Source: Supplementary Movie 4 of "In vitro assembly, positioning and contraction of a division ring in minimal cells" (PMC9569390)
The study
The authors put E. coli division proteins inside cell-sized lipid vesicles, either purified or made inside by a cell-free expression system (PURE), and film how they organise. There are no living cells. FtsZ is a filament-forming division protein, FtsA anchors it to the membrane, MinD and MinE form a reaction-diffusion system on membranes, and MinC is an inhibitor of FtsZ polymerisation.

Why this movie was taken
It combines the FtsZ-FtsA and Min systems. Vesicles contain purified FtsZ-Alexa488 (green, 2 µM), purified mCherry-MinC (magenta, 0.5 µM), Ficoll70 crowder (50 g/L) and DNA templates from which FtsA, MinD and MinE are made during filming at 37 °C. Single panel, merged confocal channels; whether it is one plane or a projection is not certain. The printed clock (h:min:s) runs from 00:00:00 to 01:06:20, about 20 s per frame. The matching figure says recording began after 5 min of expression. A scale bar is drawn; its length is not known here.

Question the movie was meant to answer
How are FtsZ and MinC distributed in the vesicles over time as the other proteins are made, and are the two distributions related?

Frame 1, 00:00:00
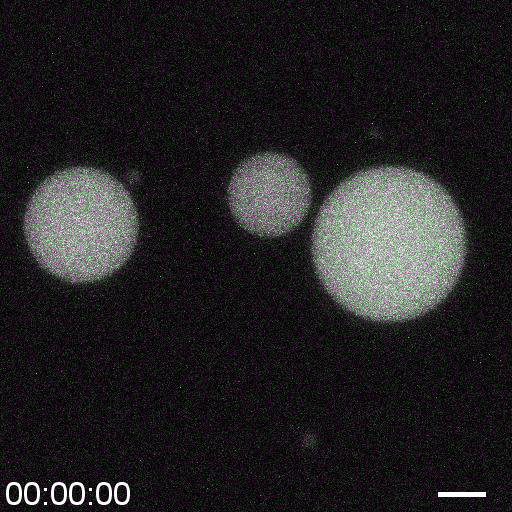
These lipid vesicles are stripped-down cells in which two E. coli division modules must be built from DNA. FtsZ is a tubulin-like GTPase that forms dynamic filaments but cannot bind lipid itself; FtsA tethers it to the membrane through an amphipathic helix. MinD binds membrane in its ATP form and recruits MinE, which triggers ATP hydrolysis and releases it, and in cells and reconstitutions this cycle produces waves or pole-to-pole oscillations. MinC rides on MinD and antagonises FtsZ polymerisation, so mCherry-MinC reports where MinD is as well as where inhibition should be strongest. The experiment asks whether newly made Min proteins pattern MinC on the membrane, and whether FtsZ-FtsA then settles where MinC is scarce.

At present neither module is assembled on the membrane. In all three round vesicles FtsZ-Alexa488 and MinC fill the lumen together, evenly, with no bright rim and no visible bundles, even with the crowder present. About 5 min of expression has therefore probably yielded too little FtsA and MinD to recruit either protein, although short FtsZ filaments would be unresolved. The smallest vesicle is dimmer, which could reflect uneven encapsulation or a shorter optical path through it.

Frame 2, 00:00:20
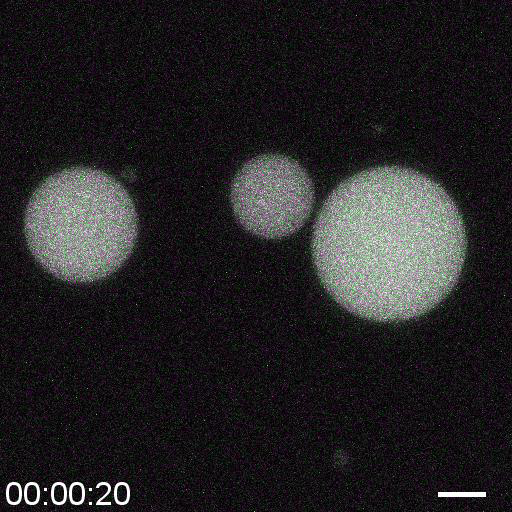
FtsZ and MinC both remain soluble, mixed evenly through the lumen of all three vesicles, with no rim at the membrane and no bundles. Twenty seconds is short for cell-free synthesis, since PURE ribosomes are generally reported to add only around one or a few amino acids per second, so a single FtsA chain of about 420 residues would take minutes to make. Little change in FtsA, MinD or MinE is therefore expected between these frames, and the result says only that membrane recruitment stays below detection.

The smallest vesicle has shifted slightly toward its large neighbour while staying round and equally bright. That is probably free drift or Brownian motion of an unattached vesicle, not a response to protein activity, because neither protein inside it has redistributed.

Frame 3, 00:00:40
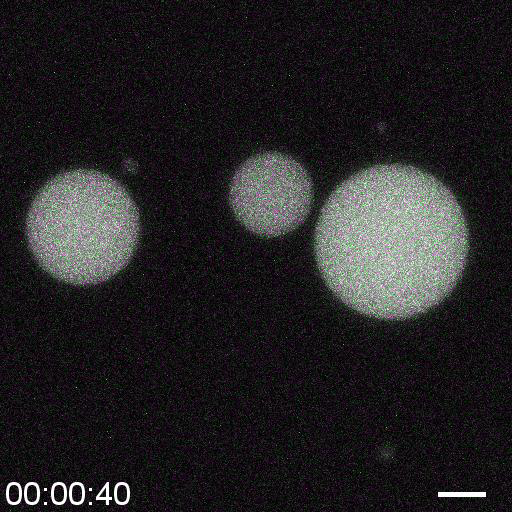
FtsZ and MinC are still waiting in solution for their membrane partners. Both fill each lumen evenly, right up to the edge, with no rim, patch or bundle, so any FtsA and MinD made so far are too scarce, or too little bound to lipid, to concentrate them visibly.

Soluble does not have to mean unassembled. At 2 µM, FtsZ is above the roughly 1 µM usually reported for assembly with GTP, which PURE supplies, so short, turning-over protofilaments are probably present but too small and mobile to resolve. MinC without MinD is known to be a weaker inhibitor, and 0.5 µM is substoichiometric to FtsZ, so it probably does not block assembly completely.

The smallest vesicle no longer approaches its large neighbour; the gap has widened slightly. The three vesicles shift by small amounts in different directions, which supports passive motion over attraction or protein-driven movement.

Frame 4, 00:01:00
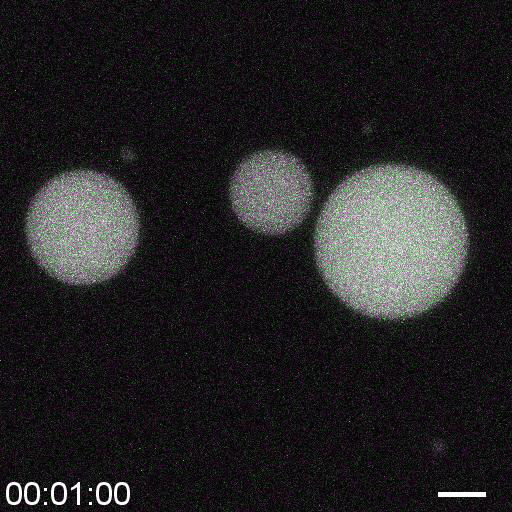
FtsZ and MinC have not visibly changed state. After roughly 6 min of expression, both still fill all three lumens evenly, with no rim at the membrane and no patch where one excludes the other. The fine speckle inside the vesicles is pixel noise, not filaments, since it does not persist from frame to frame.

The delay probably has a second cause besides slow synthesis. MinD must bind ATP and dimerise before its amphipathic helices hold it on lipid, and its binding is known to be cooperative, so early MinD would remain largely soluble and leave MinC with no membrane partner. FtsA must likewise accumulate and bind ATP before it can anchor enough FtsZ to stand out against the bright lumen. A small membrane-bound fraction of either protein could therefore be present but hidden. The absence of any pattern cannot yet show whether FtsZ avoids MinC.

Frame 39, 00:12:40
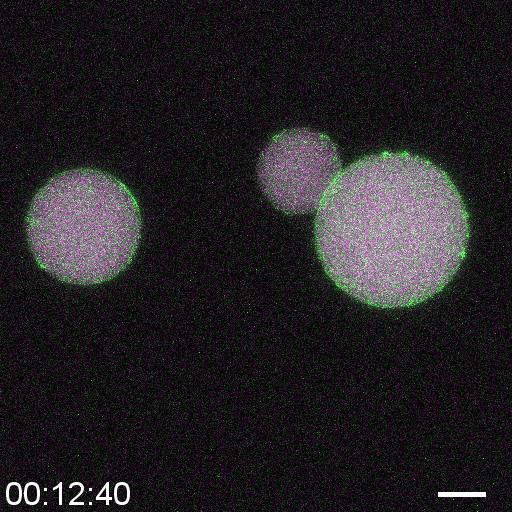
FtsZ has moved onto the membrane in all three vesicles, and it did so gradually. Its first rim spots stand out by about 00:05:40, some 11 min into expression, and they have since thickened and multiplied, so working FtsA has probably been accumulating to anchor it. FtsZ-Alexa488 now outlines each vesicle, while the lumen has shifted toward MinC, as expected if FtsZ is leaving solution; Alexa488 bleaching probably adds to that shift, since the fall began before any rim was visible.

FtsZ does not coat the membrane evenly. It forms bright spots and short arcs, nearly continuous around the largest vesicle but sparse in the smallest, which now rests against its large neighbour. These are probably clusters of FtsZ filaments held by FtsA, with crowding favouring their bundling. Some arcs hold their place for minutes, while spots in the smallest vesicle appear or disappear within 20 s, through filament turnover, sliding or vesicle rotation.

MinC remains in the lumen without a rim, so membrane-bound MinD is still below detection. The FtsZ patchiness therefore needs no Min pattern to explain it: vesicles given FtsA without Min proteins also grow membrane FtsZ networks. The membranes remain round, with no visible constriction.

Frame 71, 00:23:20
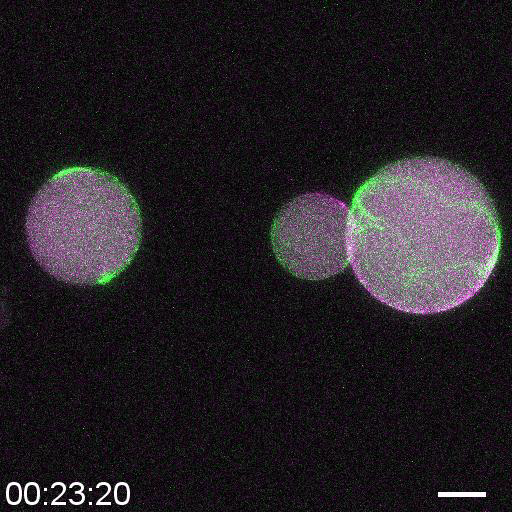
The Min system has switched on at different times in the three vesicles. MinC begins cycling on the membrane of the smallest at about 00:17:00, and of the isolated and largest ones only at about 00:21:00 to 00:21:40, so enough MinD and MinE have probably been made to oscillate, each vesicle crossing the threshold alone. In the two larger vesicles MinC alternates between opposite caps with an apparent period of 40 to 50 s, though 20 s sampling could hide a faster cycle. The cap fades almost completely at some moments, as a pole-to-pole standing oscillation would between swings; a steadily circling cap would not. The lumen becomes richer in MinC when the rim is bare, which fits one pool shuttling between membrane and solution.

FtsZ reorganises as soon as MinC cycles. In the isolated vesicle, spots all around the rim collapse within about a minute into two opposite patches between the MinC caps. In the largest, faint strands that already crossed its surface before MinC arrived are gathering into a thicker branching network anchored on two opposite sides. This timing ties FtsZ placement to the Min cycle. Recurrent inhibition by MinC-MinD probably clears FtsZ from the caps, leaving it where average MinC is lowest; bundling probably stabilises it. Exclusion is incomplete: the two proteins overlap at the cap edges.

The two patches in the isolated vesicle could belong to a ring, but no strand visibly joins them, and no constriction is visible.

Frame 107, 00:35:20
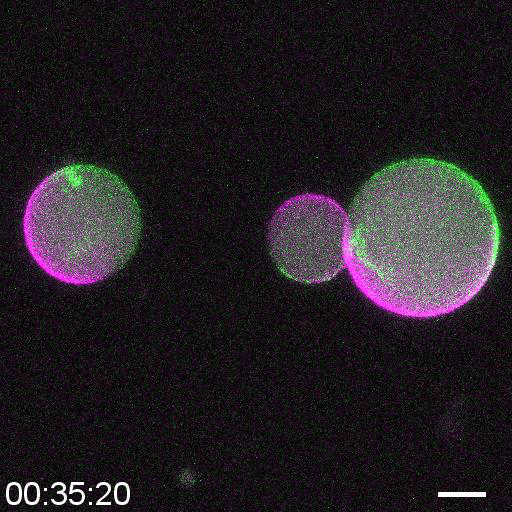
The Min system first holds FtsZ in a ring and then breaks it. In the largest vesicle the FtsZ strands merge by about 00:25 into one thick, apparently closed loop, which stays for roughly 8 min while MinC alternates between the membrane on its two sides. FtsZ is probably kept there because MinC is least present on average along the boundary between the caps. Vesicles making FtsA without Min also form closed FtsZ loops, but usually several in a mesh, so Min probably selects a single loop more than it closes one. The loop does not visibly constrict the membrane.

The loop loses its place as MinC changes from alternating to circling. From about 00:32 it bends and thins, and by 00:35 it has broken into clusters as the MinC cap begins to travel around the rim. The isolated vesicle made the same switch earlier, at about 00:27, and one of its two FtsZ patches faded. In other cell-sized compartments Min waves also pass from pole-to-pole to travelling (PMC6667215). A circling wave leaves no lasting MinC-poor zone to hold a ring.

FtsZ and MinC now occupy largely complementary membrane. MinC caps are brighter and cover nearly half the rim as the lumen dims, so more MinD has probably accumulated. The cap circles in just under 60 s, and FtsZ repopulates vacated membrane within about 20 s, probably because MinC-MinD promotes filament loss and released FtsZ rebinds FtsA elsewhere; MinDE waves could also push FtsA-FtsZ aside physically. A cluster in the isolated vesicle survives MinC's passage, probably because bundled filaments turn over slowly.

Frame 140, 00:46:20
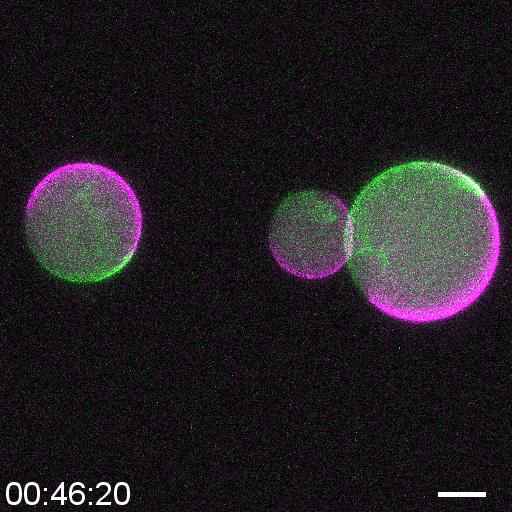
The Min system still sweeps FtsZ around the membrane, now as a sustained circulating wave. MinC caps travel clockwise around the isolated vesicle and counterclockwise around the largest one, each cycle lengthening from about 60 to 70 s and covering slightly more than half the rim. Opposite senses suggest that each vesicle runs its own MinDE cycle.

The smallest vesicle slows much more. Its cycle goes from about 80 s to about 160 s, and the MinC-free window, where FtsZ still gathers as a patch, shrinks. MinD accumulating faster than its MinE can release it would explain this; so would an effect of small size.

The caps' edges support the directions, which 20 s sampling alone would leave uncertain. FtsZ and MinC overlap brightly at the leading edge, while FtsZ is faint behind the trailing edge. FtsZ has probably rebuilt longest just ahead of the cap, and arriving MinC-MinD needs some seconds to dismantle it. FtsZ pushed forward by the MinDE wave could give the same asymmetry.

The largest vesicle keeps FtsZ clusters on opposite sides through MinC's passage, probably slow-turnover bundles left from its broken loop. FtsZ therefore appears to have a mobile fraction that follows the wave and a smaller resistant one. Neither visibly constricts the membrane.

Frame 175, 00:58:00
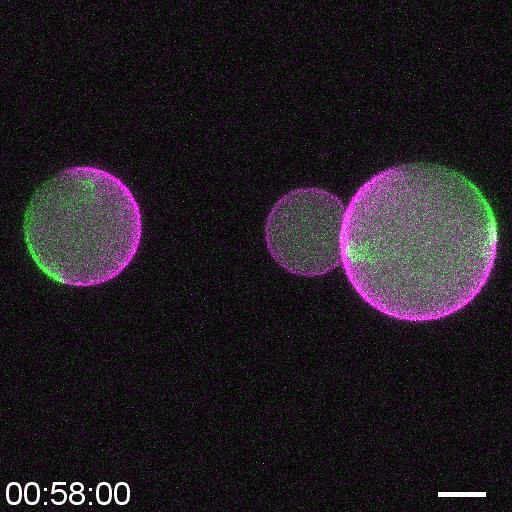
The Min system now behaves differently between vesicles. In the smallest one the slowing cycle has stopped: the last MinC-free patch, still holding FtsZ, closes at about 00:50:40, and MinC has coated the whole rim evenly for the 7 min since. MinD therefore probably stays bound all around. Continued MinD synthesis beyond what its MinE can release would explain this, or the vesicle may be too small to sustain a wave. FtsZ no longer marks its membrane and remains only as diffuse lumen signal, as expected if MinC-MinD inhibition is no longer interrupted. An oscillation along the optical axis is possible, but the steady rim makes it less likely.

In the two larger vesicles, the circulating waves keep their directions and go on slowing, to about 85 to 90 s per turn in the largest and about 100 s in the isolated one. MinC now covers roughly two-thirds of each rim on average, probably because MinD has accumulated, and FtsZ is squeezed into a moving window that it refills ahead of the next cap. A few FtsZ clusters still survive under MinC, supporting a slow-turnover, bundled fraction. No vesicle visibly constricts.

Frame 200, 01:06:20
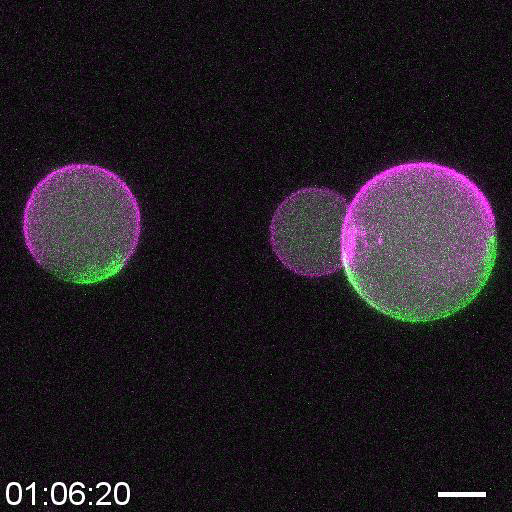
The two larger vesicles still run circulating Min waves in their original opposite directions, and the waves have continued their gradual slowing. A turn now takes about 140 s in the isolated vesicle and about 110 s in the largest, with MinC on nearly three-quarters of the rim. In filamentous cells, more MinD relative to MinE is known to lengthen the Min cycle (PMC12263437), and that probably happens here; dwindling ATP could contribute.

In the largest vesicle, FtsZ and MinC use the same membrane in turn. Near its small neighbour, an FtsZ patch gives way to MinC within about 40 s, while FtsZ refills much of the newly vacated opposite rim in 20 s. This supports a shared, MinC-governed FtsZ pool. Few FtsZ clusters now persist under MinC, so the resistant fraction looks smaller than earlier. MinC also marks small foci and curved strands just inside the contact with the small neighbour, even while FtsZ holds the rim there; these could be folded membrane or aggregates and do not follow the wave cleanly.

In the smallest vesicle, MinC remains evenly membrane-bound and FtsZ diffuse, making arrested cycling more likely. FtsZ tracks MinC-poor membrane, but no vesicle visibly constricts.

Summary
These vesicles build two division modules in sequence from DNA, and the Min system ends up controlling where FtsZ binds. At 00:00:00 to 00:01:00, FtsZ and MinC were soluble throughout the lumen. FtsZ appeared on the membrane from about 00:05:40, and by 00:12:40 it formed spots and arcs, probably anchored by newly made FtsA, while MinC was still soluble. MinC began cycling on the smallest vesicle at about 00:17:00 and on the other two at 00:21:00 to 00:21:40. In those two it alternated between opposite caps every 40 to 50 s, and FtsZ collected between the caps.

In the largest vesicle FtsZ formed one apparently closed loop from about 00:25, with MinC alternating on its two sides. The loop broke up between 00:32 and 00:35, as MinC changed from alternating to circling. MinC caps then circulated around the two larger vesicles in opposite senses, slowing from about 60 s to about 110 and 140 s per turn, and FtsZ refilled the membrane they vacated. The smallest vesicle slowed to about 160 s and stopped cycling by about 00:51, with MinC all around its rim and FtsZ diffuse. No vesicle visibly constricted.

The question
FtsZ and MinC begin evenly mixed in the lumen, move to the membrane at different times, and then occupy largely complementary regions that alternate in time. The movie answers this clearly for distribution. FtsZ patterns alone until MinC cycles; it redistributes within about a minute of MinC's arrival in the isolated vesicle, sits between alternating caps as patches or a ring, and later follows the circling MinC-poor window, biased toward the front of the next cap. Exclusion is incomplete, with overlap at cap edges and some FtsZ clusters surviving under MinC, fewer of them with time.

The cause is answered only partly. Inhibition by MinC-MinD is likely, but this movie has no MinC-free control, and on flat membranes and in droplets MinDE waves pattern FtsA-anchored FtsZ even without MinC (PMC9262947). Physical displacement therefore remains possible.

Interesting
The FtsZ ring lasts only while MinC alternates between two sides. It is lost as the wave starts to circle, and the isolated vesicle's paired patches fade after the same switch. A standing oscillation may therefore be needed to hold a ring in place. I am fairly sure of the order, given 20 s sampling, but not that the wave change causes the loss. In other artificial cells raising MinE favours standing waves (PMC9177070), so adding MinE during the circling phase, with faster imaging, would test whether the ring returns. FtsZ also forms loops in vesicles with FtsA and no Min, so Min probably selects one loop more than it closes it.

The cycle slows steadily and MinC occupies the membrane for a growing share of it. MinD accumulating relative to MinE, or falling ATP, could explain this. I am confident of the slowing, not the cause. Varying the minD:minE DNA ratio, or replenishing energy, would separate them.

The smallest vesicle starts cycling first, slows most and stops, losing membrane FtsZ while its neighbours continue. Small size or a different protein ratio could arrest the wave. The arrest is fairly certain, lasting the final 15 min, but it is one vesicle. Imaging many vesicles in three dimensions, with MinD and MinE quantified, would test size against composition.

